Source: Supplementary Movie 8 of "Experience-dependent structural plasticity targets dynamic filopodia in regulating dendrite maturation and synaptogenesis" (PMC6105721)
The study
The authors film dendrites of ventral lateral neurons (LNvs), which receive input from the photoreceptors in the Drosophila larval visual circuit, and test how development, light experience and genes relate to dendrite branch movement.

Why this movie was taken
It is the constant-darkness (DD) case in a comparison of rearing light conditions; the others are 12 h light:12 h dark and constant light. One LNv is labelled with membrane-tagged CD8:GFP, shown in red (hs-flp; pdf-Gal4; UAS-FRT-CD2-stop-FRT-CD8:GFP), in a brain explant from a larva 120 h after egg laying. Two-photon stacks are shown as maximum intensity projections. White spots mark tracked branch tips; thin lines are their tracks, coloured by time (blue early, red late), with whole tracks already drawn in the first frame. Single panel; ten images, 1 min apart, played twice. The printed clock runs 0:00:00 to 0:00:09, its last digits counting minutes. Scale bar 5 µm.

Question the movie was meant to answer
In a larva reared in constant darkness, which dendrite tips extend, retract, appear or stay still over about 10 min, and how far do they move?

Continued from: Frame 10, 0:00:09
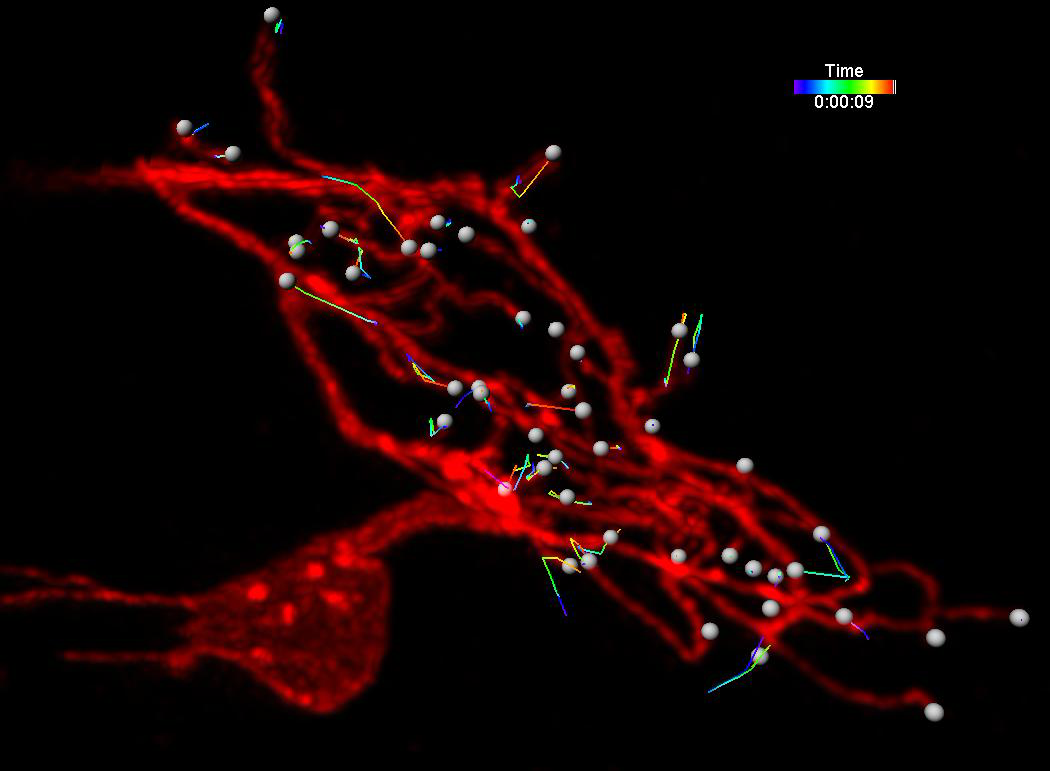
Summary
An LNv dendrite combines a stable scaffold of thick branches with thin twigs that each extend or withdraw separately. The scaffold probably rests on microtubules and the twigs on actin, but neither is labelled. The soma-facing distal twig grew about 3.5 µm from 0:00:00 to 0:00:02, retracted onto its parent branch by 0:00:06, regrew about 1.2 µm by 0:00:08 and partly withdrew by 0:00:09. On the outer flank, one filament advanced about 2.5 µm up to 0:00:05 and then retracted, while a new one rose from the same stem at 0:00:06 and gained over 3 µm by 0:00:07. A further filament sprouted at the thick-branch bend at 0:00:08 and reached about 2.3 µm. Inside the distal bend, a thread bridging the loop collapsed by about 2.3 µm at 0:00:04, and a second, extended at 0:00:02, was gone by 0:00:06. The long terminal twig fluctuated and ended about 0.8 µm beyond its start. Main branches and the outermost distal tips held throughout, which argues against tissue drift. Such reversals fit exploration for contacts, but photoreceptor axons were not visible, so that purpose is a guess.

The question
Largely answered for this cell. Of nearly fifty tracked tips, many stay within about 0.5 µm, including the outermost distal ones. Clear extension occurs in the soma-facing distal twig, two outer-flank filaments, the distal-bend thread and the thick-branch bend. Clear withdrawal occurs in the distal and flank twigs, both distal-bend threads and a twig below the main branching point, which shortens about 2.7 µm and is lost by 0:00:06. New membrane appears at 0:00:06 (flank) and 0:00:08 (bend) where none was visible before, although the sites carried tracked spots from the start. Active tips usually move 1–3.5 µm. Two runs along inner branches reach 4–5 µm; fading membrane favours withdrawal for the upper one, and the other is unresolved. In the companion movies, about a fifth of one-minute tip shifts exceed 0.5 µm in this dark-reared cell and a similar share in the 12 h light:12 h dark cell, but none in the constant-light cell, which also has far fewer tips. This fits suppression of motility by constant light more clearly than promotion by darkness, but one cell per condition cannot establish either. Projection omits depth.

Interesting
First, the distal twig regrew along its old path after withdrawing so far that no stub was visible. The site may keep actin-assembly machinery, or surrounding tissue may guide regrowth. The regrowth is clear, the cause uncertain. Imaging an actin reporter with the membrane marker, sampled faster and longer, would show whether actin persists at abandoned sites and whether they restart more often than chance.

Second, two flank filaments on one stem exchanged roles between 0:00:05 and 0:00:07. They may compete for resources in that stem, or coincide by chance. Confidence in competition is low, from one pair. Comparing the timing of many sibling pairs with shuffled pairs, then ablating one filament by laser, would test it.

Third, fine processes leave or pass the soma opposite the stout neurite and stay still throughout. The cell in the light:dark companion movie has a similar thin process at that pole, so they may be extra soma-derived neurites, unexpected because most insect central neurons are unipolar. Fibres of another labelled cell remain possible. Their attachment is uncertain in projection. Single-plane stacks and multicolour labelling of individual LNvs would settle it.

